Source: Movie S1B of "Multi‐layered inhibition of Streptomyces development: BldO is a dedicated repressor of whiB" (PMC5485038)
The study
The authors investigate bldO, a gene encoding a putative transcription factor in the filamentous, spore-forming bacterium Streptomyces venezuelae. They compare growth and development in the wild type, a bldO deletion mutant, the complemented mutant and strains constitutively expressing whiB or whiA.

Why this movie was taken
It is the wild-type reference for the other strains. Spores were loaded into a microfluidic plate at 30°C under a constant flow of fresh nutrient broth (DNB) and left to equilibrate for 2 h before imaging. The strain carries an FtsZ-YPet translational fusion expressed from the native ftsZ promoter; FtsZ is a cell-division protein that forms rings (Z rings) at division sites. This is a single panel showing the YFP channel only (yellow; widefield, 100x oil objective, 350 ms exposure); the matching DIC movie is separate. One image was taken every hour; the clock at bottom left gives the time since the first image, from 00:00 to 27:00 (h:min). Playback is 5 frames per second. There is no scale bar in the frames shown.

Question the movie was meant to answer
When, where and in what pattern does FtsZ appear as the wild-type strain grows and develops, and how much of the biomass is involved?

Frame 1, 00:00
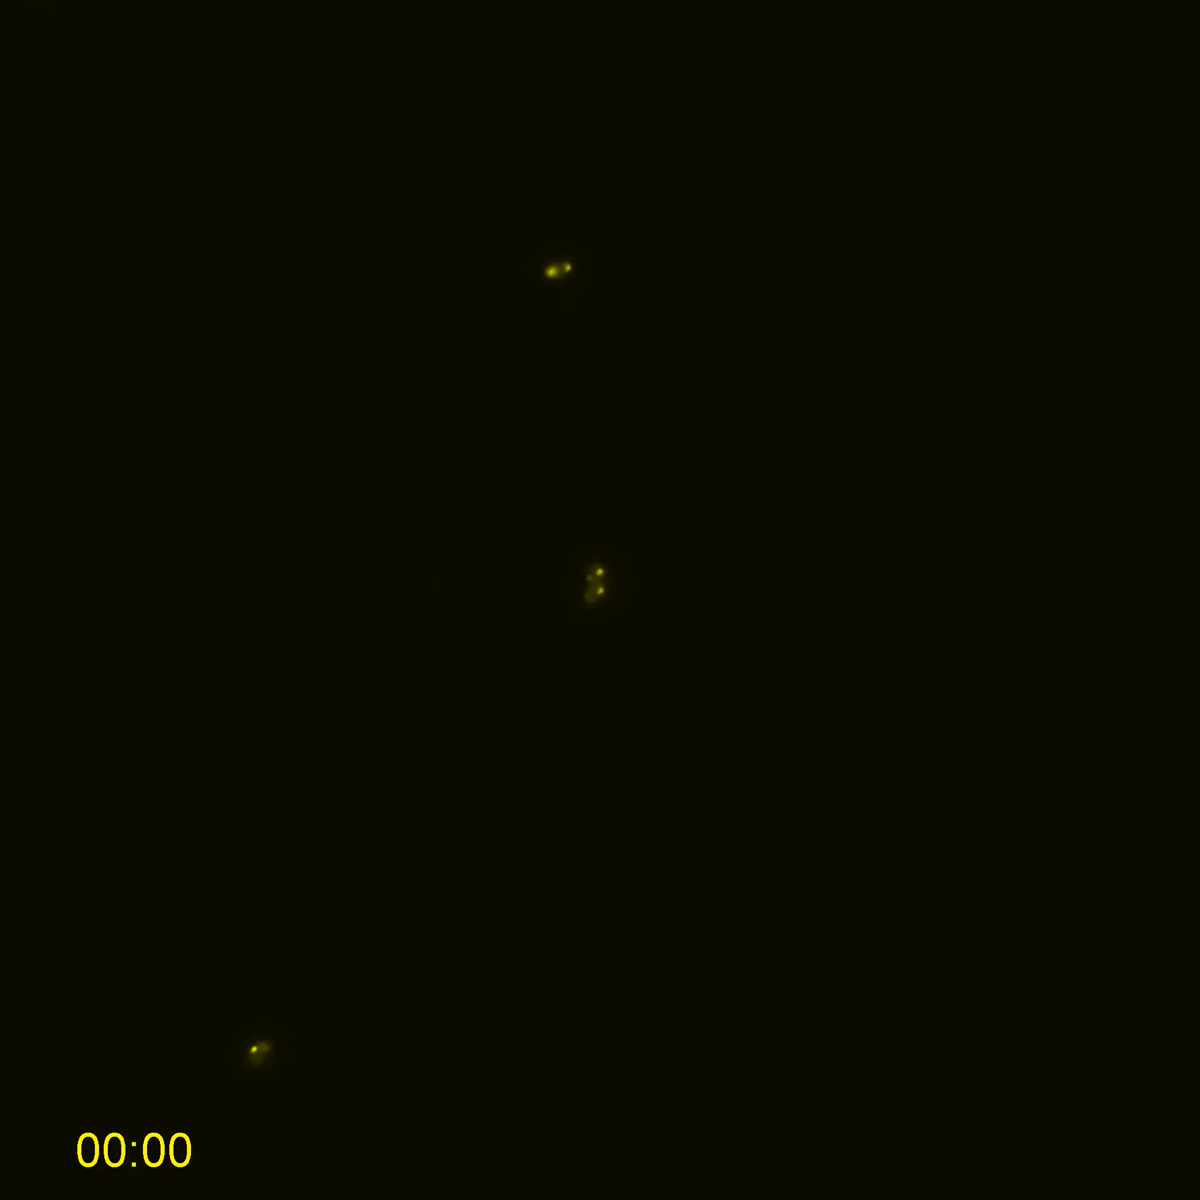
Streptomyces venezuelae grows from spores into branching hyphae that extend at their tips, and it uses FtsZ in two different ways. In vegetative hyphae, occasional Z rings build cross-walls that leave long, multigenomic compartments connected. During sporulation, which this species completes even in liquid, work elsewhere shows that WhiA and WhiB together help raise ftsZ expression (PMC4850268). FtsZ then assembles into ladders of closely spaced rings, whose septa cut a hypha into a chain of single-genome spores. Because the FtsZ-YPet fusion is driven by the native ftsZ promoter, its signal reports both how much FtsZ the cells make and where it assembles. This wild type sets the normal timing, pattern and extent of division against which loss of bldO, or constitutive whiA or whiB, can be judged.

The culture is at its starting point: three isolated spores or small spore groups, already about 2 h in the chamber, carry one or a few compact foci each. These probably represent FtsZ-YPet inherited from the previous sporulation or made at germination, though spore autofluorescence could contribute. No labelled hypha or ladder is visible, and the matching DIC movie shows no germ tube on any of the three, so outgrowth has not begun.

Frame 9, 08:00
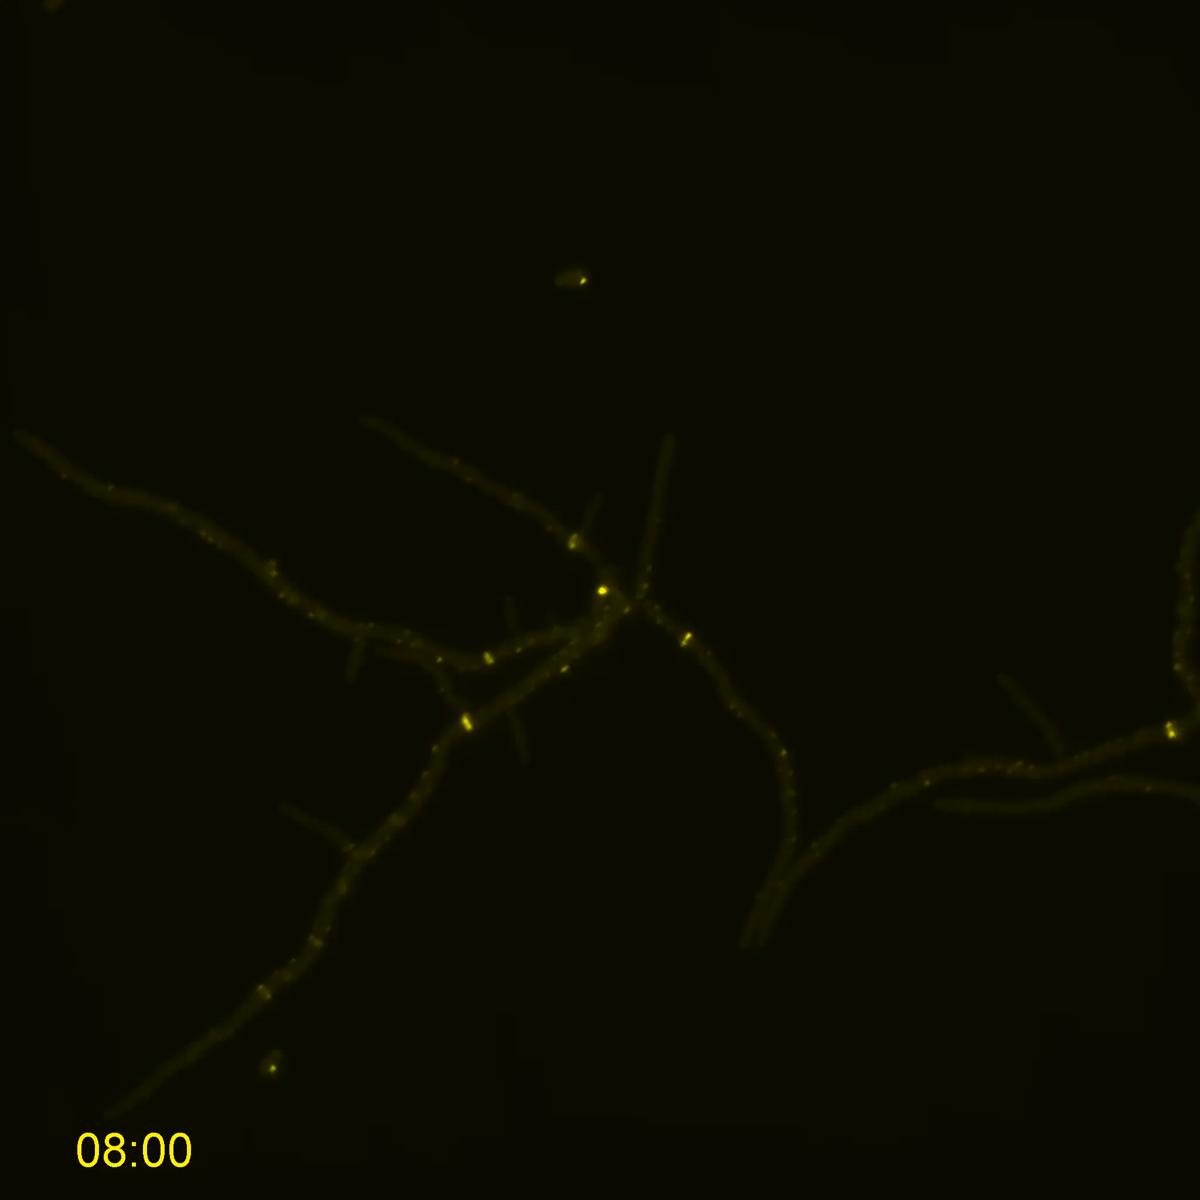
The germinated central spore group has become a young vegetative mycelium that divides only sparsely. Its bright foci lose more than half their peak brightness by 04:00 while the total signal hardly changes, so the FtsZ-YPet mostly spreads out as the spores swell. Short germ tubes appear at 04:00, two clear hyphae by 05:00, and total signal then rises about threefold by 07:00, as expected if the outgrowing hyphae make new FtsZ. By 08:00 they have extended and put out short side branches, and hyphae from a neighbouring mycelium have entered the field. The other two spore groups remain without germ tubes.

FtsZ-YPet now forms a few solitary, widely spaced rings, probably at future cross-walls. Two already present at 07:00 hold their positions while one hypha nearly doubles the distance from its ring to its tip, as expected if growth is confined to the tip and older wall stays put. The faint haze and small foci along older hyphae are probably unassembled or partly assembled FtsZ; newest tips and branches have few foci. With no ladders, FtsZ is present through much of the biomass but assembled into rings at few sites, consistent with vegetative rather than sporulation division.

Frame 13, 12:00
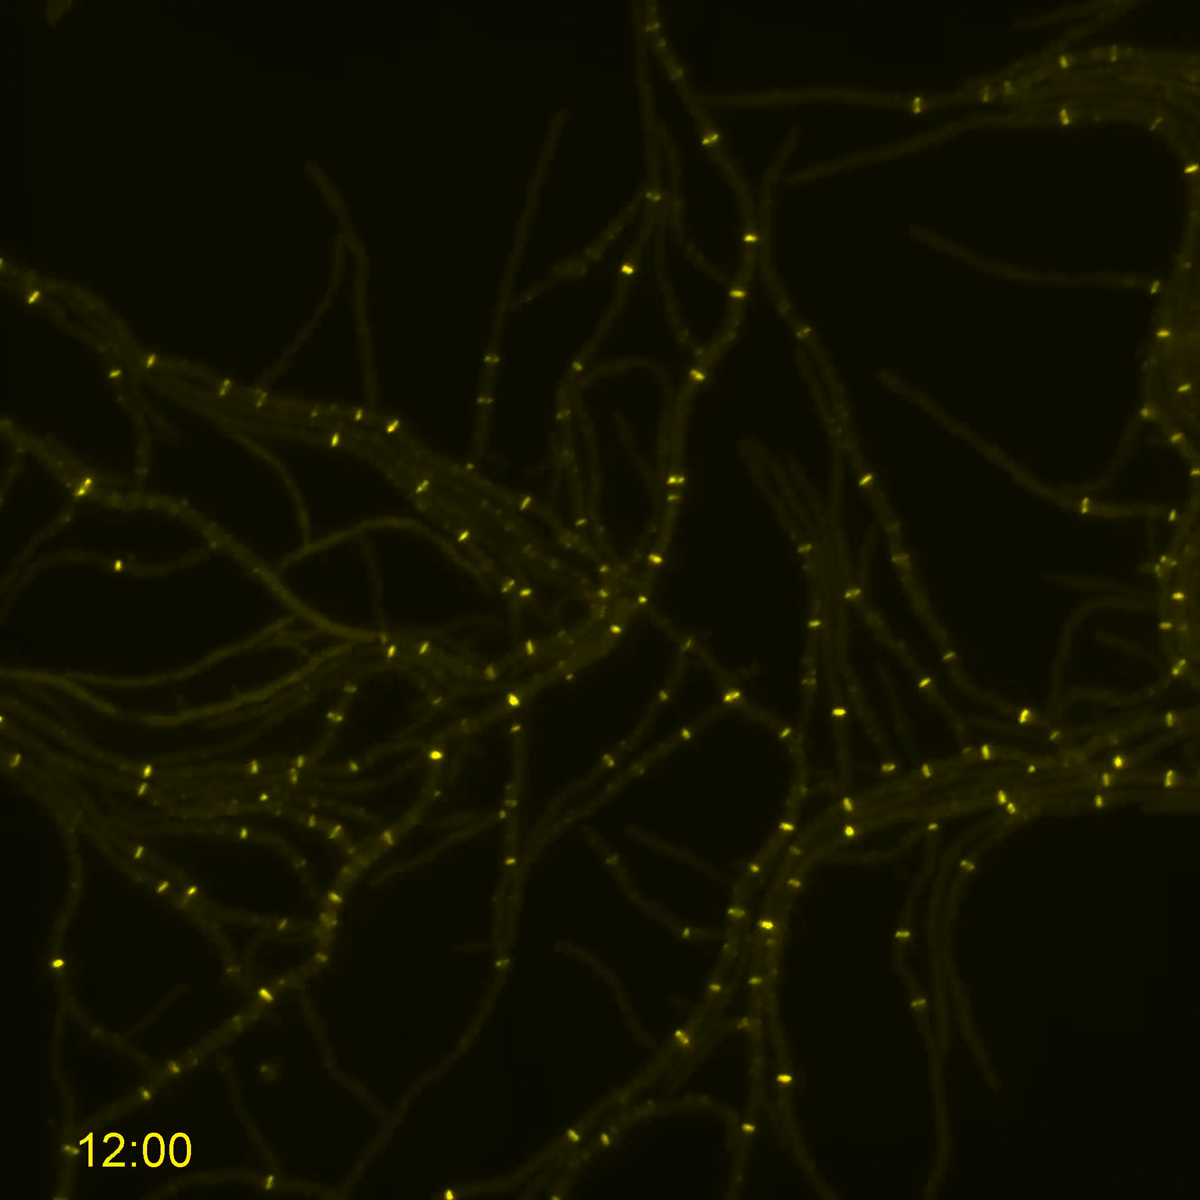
The mycelium is expanding by tip growth and branching, while vegetative division scales up with it. Total hyphal length more than doubles from 07:00 to 08:00 and again from 09:00 to 10:00, yet hardly changes between 08:00 and 09:00. Every tip of both mycelia stalls together and the rings look the same, so those two images were more likely taken close together than separated by a real pause. From 10:00 branches multiply and pack into bundles. The upper spore, ungerminated at 08:00, shows a germ tube at 10:00 and hyphae at both ends of its swollen body by 12:00.

FtsZ-YPet rings have risen from a handful to well over a hundred, but along single hyphae they mostly remain several hyphal widths apart; dense-looking patches are overlapping hyphae. Ring-free tips suggest that division sites are placed in wall the tip has already left behind. Some rings from 08:00 stay in place but fade as others form, probably as FtsZ leaves finished cross-walls and is reused.

In the central mycelium a stretch of the old leftward trunk and a few hyphae beside it now glow evenly, and the trunk has lost a bright ring it carried at 11:00. DIC shows single hyphae there, so overlap does not explain the glow. FtsZ released from rings, or an early rise in FtsZ, could. No ladders have formed, so division still looks vegetative.

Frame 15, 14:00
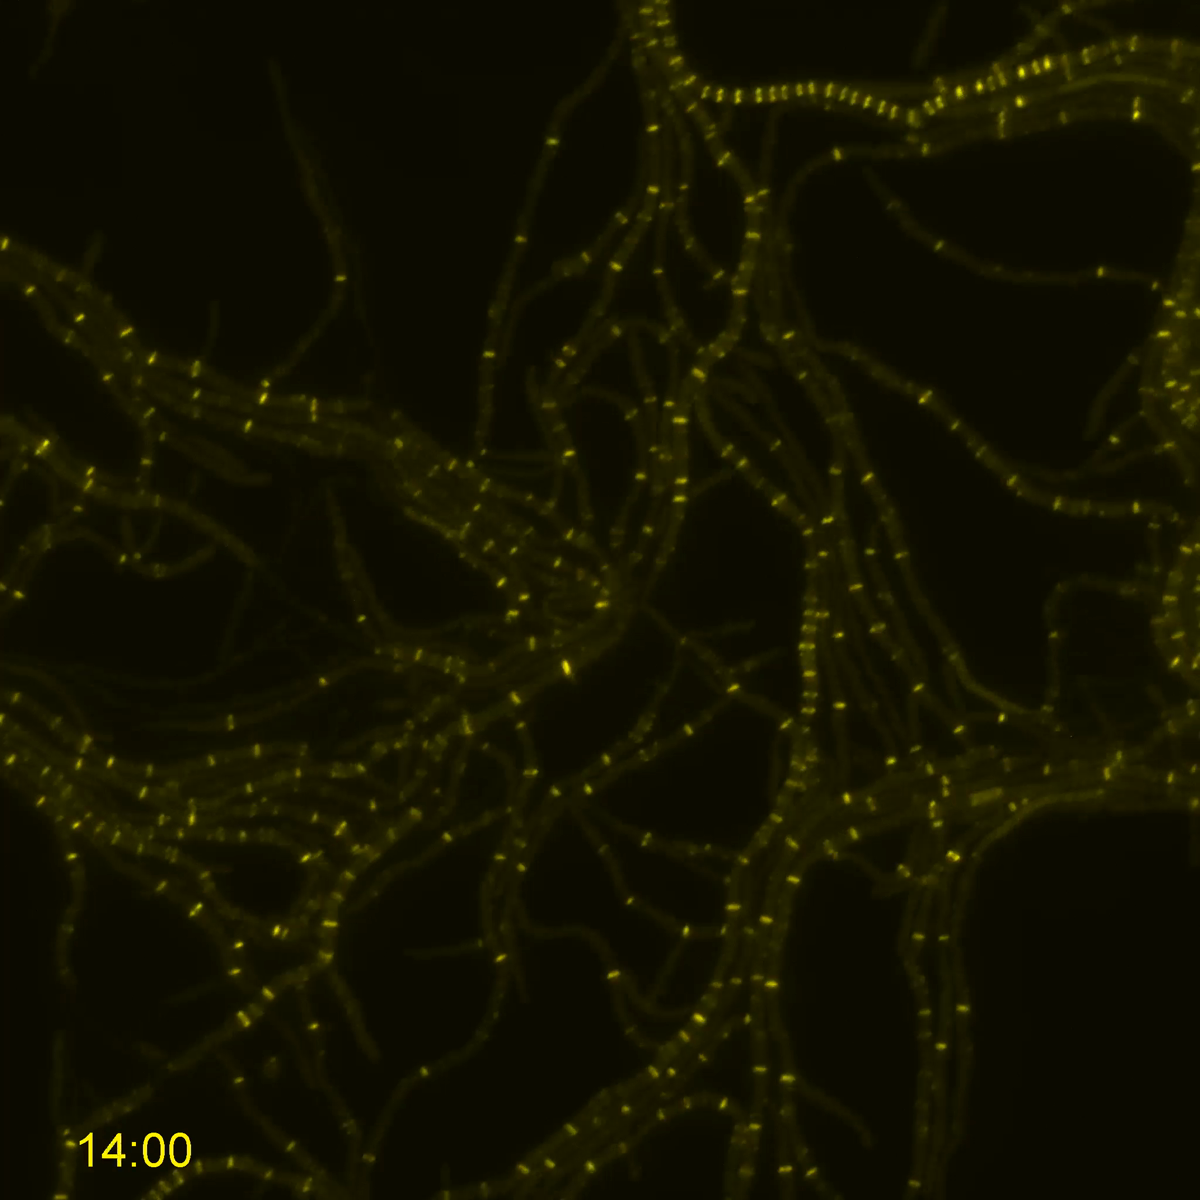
The first hypha has committed to sporulation while most of the mycelium still divides vegetatively. The hypha running from the neighbouring mycelium to the upper stem held only one or two rings on its free stretch at 12:00. By 13:00 FtsZ-YPet forms a faint ladder along it, and by 14:00 the rings are about twice as bright and evenly spaced, a little under one hyphal width apart. They appear along the whole stretch within an hour, so this hypha probably crossed an FtsZ threshold as a unit, consistent with WhiA/WhiB-driven ftsZ expression; elsewhere, too, wild-type ladders form nearly synchronously within a tip compartment (PMC8748795). The hypha is still smooth in the matching DIC movie, so septation and spores are not yet visible.

Elsewhere rings keep multiplying but remain fewer and less regular; a closer-spaced run in the hyphae right of centre could be a second ladder or overlapping hyphae. The evenly glowing central hyphae have instead lost their FtsZ-YPet: by 14:00 a stretch of the old trunk is almost dark, with a sharp edge against a still-labelled stretch of the same hypha, although its body remains visible in DIC. They were therefore not preparing ladders. Loss confined to one stretch suggests that a compartment is degrading its FtsZ or leaking its contents, probably behind a cross-wall. Entry into sporulation is asynchronous between hyphae sharing the same broth, suggesting local or internal control.

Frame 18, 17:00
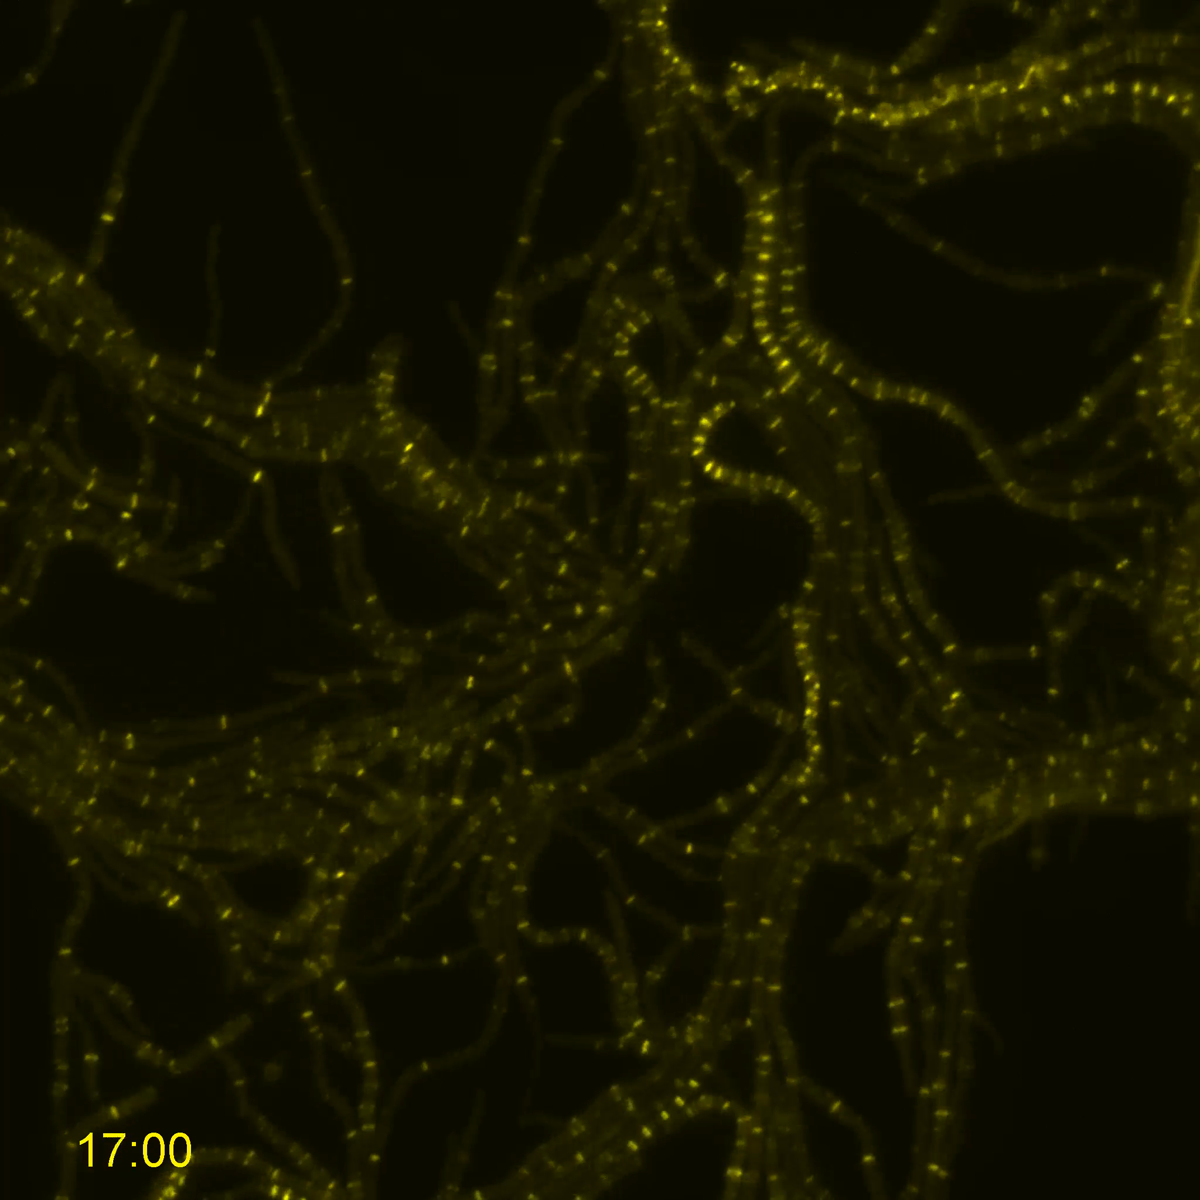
Sporulation is spreading to more hyphae, but still hypha by hypha, and the first one has already divided into a spore chain. The first ladder brightens until 15:00-16:00, when its hypha is still smooth in the matching DIC movie; by 17:00 the hypha has broken into a twisted chain of short, rounded bodies and its rings into irregular foci. The change marks constriction and separation of prespores, about four hours after its rings first appeared.

The closer-spaced run right of centre is now clearly a second ladder: its FtsZ-YPet rings brighten in the lower stretch by 15:00, while the adjoining upper stretch, sparsely ringed at 14:00, fills in. If this is one hypha, commitment can proceed by segment, perhaps bounded by cross-walls, so my "as a unit" reading may apply to a compartment rather than a whole hypha. It also bows into a loop, probably as surrounding growth pushes on it. New ladders emerge in the hyphae below the upper stem by 16:00 and are bright and regular by 17:00; fainter ones appear nearer the centre.

Not every bright hypha is making rings: one at the right-hand edge of the field glows evenly at 16:00-17:00, which could be unassembled FtsZ. Most of the mycelium still carries sparser rings.

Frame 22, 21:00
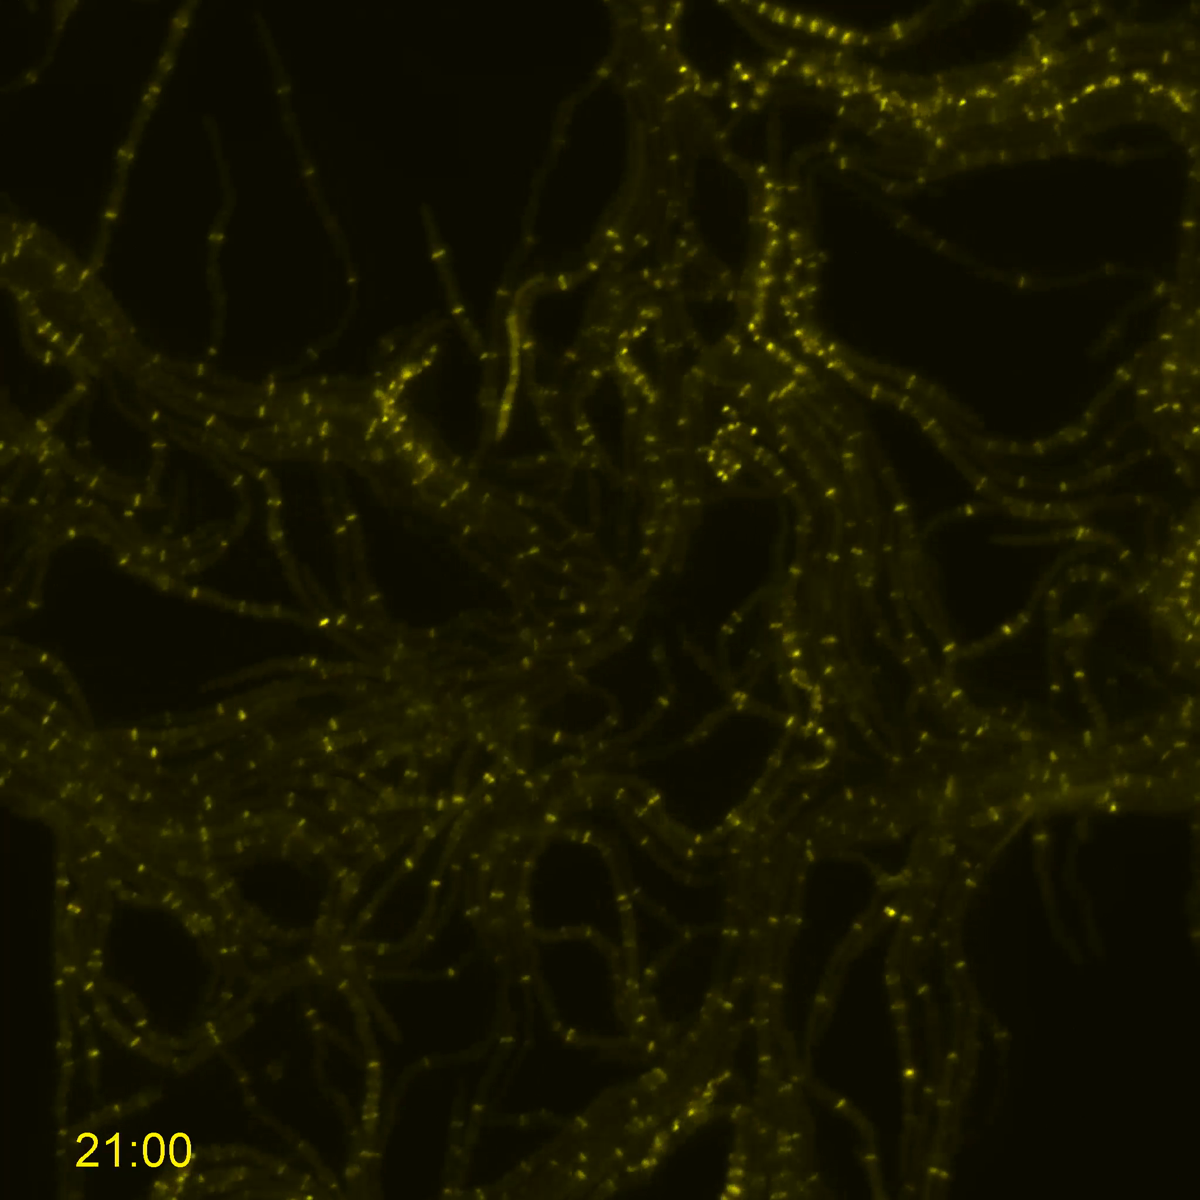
Sporulating hyphae are now leaving the ladder stage as they divide into spores, while others are only entering it. The ladders below the upper stem stay regular through 18:00-19:00, then their FtsZ-YPet rings shrink into compact, uneven foci by 21:00, as the hyphae turn constricted and beaded in the matching DIC movie from about 20:00. The looped hypha breaks up earlier, collapsing at 18:00-19:00 into a cluster of dots that DIC shows to be a clump of short, rounded bodies. Ladders of different ages repeat this sequence over roughly two to four hours, so ring loss goes with septum closure and fragmentation; the dots are probably FtsZ remnants in separating prespores.

New ladders appear beside the left-hand bundle (bright by 18:00-19:00, breaking up by 20:00-21:00) and along the upper edge. A hypha left of the upper stem fails instead. It forms a ladder by 19:00-20:00, but its upper end already glows evenly at 20:00, and by 21:00 the glow has replaced nearly all its rings. DIC shows the same single hypha thinning and tapering at its tip, so overlap is unlikely; its rings have probably disassembled in a failing cell. Most biomass still has sparse rings, and some tips keep extending.

